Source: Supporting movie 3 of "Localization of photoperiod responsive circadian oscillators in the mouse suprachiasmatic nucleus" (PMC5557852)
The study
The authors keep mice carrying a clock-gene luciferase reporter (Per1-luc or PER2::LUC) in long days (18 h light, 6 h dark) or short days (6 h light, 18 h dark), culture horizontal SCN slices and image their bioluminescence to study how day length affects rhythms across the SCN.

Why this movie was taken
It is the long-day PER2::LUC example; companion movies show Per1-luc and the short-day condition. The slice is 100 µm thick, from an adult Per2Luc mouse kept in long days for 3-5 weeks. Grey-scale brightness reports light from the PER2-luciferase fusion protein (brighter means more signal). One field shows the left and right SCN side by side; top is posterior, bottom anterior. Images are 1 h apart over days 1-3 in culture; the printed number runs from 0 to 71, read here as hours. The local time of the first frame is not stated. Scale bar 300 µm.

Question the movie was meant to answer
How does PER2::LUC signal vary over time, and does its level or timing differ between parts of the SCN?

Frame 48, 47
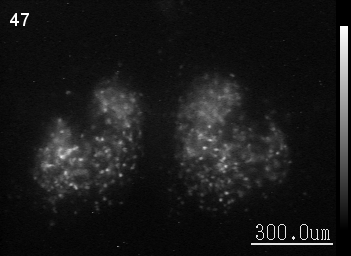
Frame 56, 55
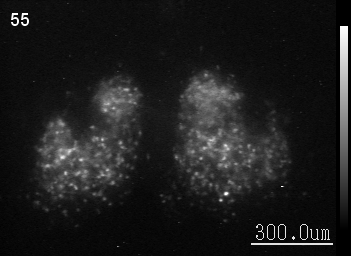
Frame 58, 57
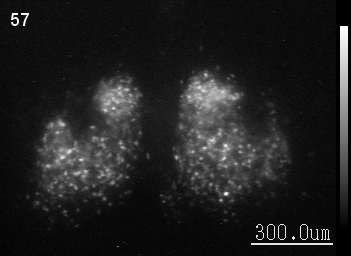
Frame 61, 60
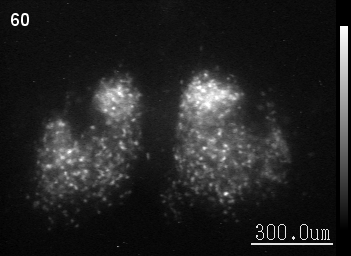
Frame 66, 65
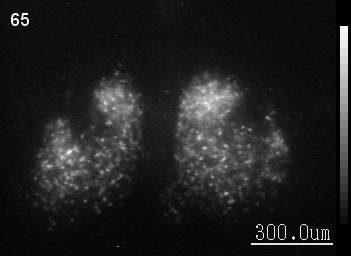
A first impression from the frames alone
A pair of adjacent cells surges in PER2::LUC on day 3, far above their own earlier level and through the regional trough. Seen: the pair gains from about hour 47 and keeps rising through hours 50-54 while most of that nucleus is dim. One cell becomes the most intense point in the SCN at about hours 54-57, then fades by about hour 64. No point of comparable intensity is seen there at the equivalent phases of days 1 or 2 (about hours 8-10 and 31-33). The surge lasts many hours, so it is not a single-frame hit, and other cells do not sharpen with it. Inference: this could be a real one-off increase in PER2, such as acute induction by local calcium/CREB signalling, reduced turnover, or a change in luciferase access to luciferin in a stressed or dying cell. It could also be two cells moving into focus. The pair are neighbours, which suggests a shared local cause or a sister or contact relationship.

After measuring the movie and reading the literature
Two nearby clock cells flare out of step
In one cultured slice of the mouse brain clock, two cells about 30 micrometres apart brightened together for roughly ten hours on the third day while most of their surroundings were dim; one had almost vanished by the end, and the other was rising again early, with the cause unknown.

The cause of this event cannot be tested here: there is no calcium or viability reporter, no focus stack, no raw counts and nothing after hour 71. What follows is one event in two cells, in 1 of 4 movies.

In most cells of the SCN, PER2::LUC rises and falls once a day, with some spread in timing. In this long-day slice two cells at the anterior edge of the right nucleus break step on day 3. They brighten from about hour 44-45, climb through the regional trough at hours 48-49 and peak at hours 54-56; the regional mean peaks near hour 60-61. A grows about four-fold, to display saturation; B about 2.7-fold.

The light increase is real. Width is nearly constant during the main rise, light integrated over wider windows grows, and the nucleus does not sharpen. Two measurements count the other way: both spots were broader before the surge, and both moved about 0.7 px together, more than their surroundings. A second cell coming into view, or deep out-of-focus movement, is therefore not excluded.

The first reading needs three corrections. The cells are about 31 µm apart, so contact or a sister relation is not shown. Neither site was dark before: A carries humps near hours 11, 33-35 and 56, and others at 18-19 and 40; B peaked near 15-16 and 39 with the nucleus, then at 55. Their fates differ: A reaches a trough at hour 67 and is rising by hour 71; B falls well below its level 24 h earlier and has not returned when the movie ends.

The pairing is suggestive only. Between frames 45 and 53 A and B are the top two risers of 308 spots, and two random spots lie this close with P = 0.0044, but this was chosen after looking. In a scan of many windows B is about sixth, and by day3/day2 maximum A is 7th and B 27th of 308. Four of four other spots near A do not rise. A clear bright pair appears in 0 of 3 companion movies; single spots with one dominant day number 7 of 186 here, 1 of 101 in the other PER2::LUC slice, and 38 of 174 and 69 of 143 in the Per1-luc slices.

The paper's cell traces stop at day 2, and its maps show scattered deviant anterior phases. The nearest opened work shows amplitude far noisier than period in single PER2::LUC cells, and unstable timing in isolated SCN neurons. Noisy, phase-varied cells that happened to coincide are the most economical account; shared induction, or loss of B after a last flare, remain possible.

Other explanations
1. Shared local event (acute calcium/CREB or paracrine induction), about 15%. For: same onset (about hour 44-45), peaks at hours 54-56, post-hoc P 0.0044. Against: 4 of 4 other spots within 12 px of A do not rise (-13, 0, -12, -5); one pair only; scan rank of B about sixth. Mechanism untested.
2. Stress or death, or changed luciferin access or PER2 turnover, about 15% as the main cause, more likely in B than A. For: B falls to 156-240 in frames 66-72, against 670 at frame 42, 24 h before frame 66. Against: A rises again in place at hours 68-71; B could be at an advanced trough.
3. Cells moving into focus or a second cell coming into view, about 13%. For: both spots narrowed before or at the start of the surge, and both moved about 0.7 px together. Against: width is flat through the main rise, large-window light rises and nuclear sharpness is unchanged. A cell deep in the 100 µm slice, blurred beyond the windows, is not excluded.
4. Camera hit, splice or display change, about 2%: smooth many-hour curves and unaffected neighbours; a genuine single hit at (282,186), frame 56, looks different.

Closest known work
Nearest opened: PMC3315561 (passages): single PER2::LUC fibroblasts vary much more in amplitude (CV 37%) than in period (7.3%) from cycle to cycle. Same: reporter and single-cell amplitude noise. Differs: uncoupled fibroblasts. Left as new here: only one off-phase, coincident rise of two neighbours inside an adult SCN slice.
PMC2776301 (passages): dissociated SCN neurons fit as noisy oscillators, noise comparable to amplitude. Differs: dispersed cells and models.
PMC6892917 (passages): solitary SCN neurons, PER2 cycle variability 3.2 ± 2.4 h, damping ratio 1.4 ± 1.2; two neurons on one island desynchronise. Differs: isolated cells.
PMC9543151 (passages): single-cell PER2::LUC timing in SCN explants; passages returned say nothing on surges.
Abstract openings only, not opened: PMC2953532 (stochastic PER2 in Bmal1-null SCN), PMC3162606 (phase waves). None of the ten or fewer searches returned a two-cell off-phase surge; that is not proof of absence.

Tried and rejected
Camera hit: rejected by 3-frame median traces. Bleed between A and B: rejected, 8.5 px against sigma about 1-1.5 px. Pure focus change or bulk drift: not supported, but not fully excluded (widths before the rise were larger; shared 0.7 px shift). 'No earlier counterpart': rejected, smaller peaks exist at both sites on days 1-2. 'Fades by hour 64': true for B, not for A (about 70% of peak at hour 63). Slice-wide day-3 gain: rejected, median day3/day2 maximum ratio 0.98 of 308 spots. Uniqueness of single-cell surges: rejected, e.g. (62,124) and (176,157) peak about 2x higher on day 3, nearer normal phase. Strong statistics for the pair: rejected as post hoc; B ranks about sixth in the scan and 27th of 308 by day3/day2 ratio.

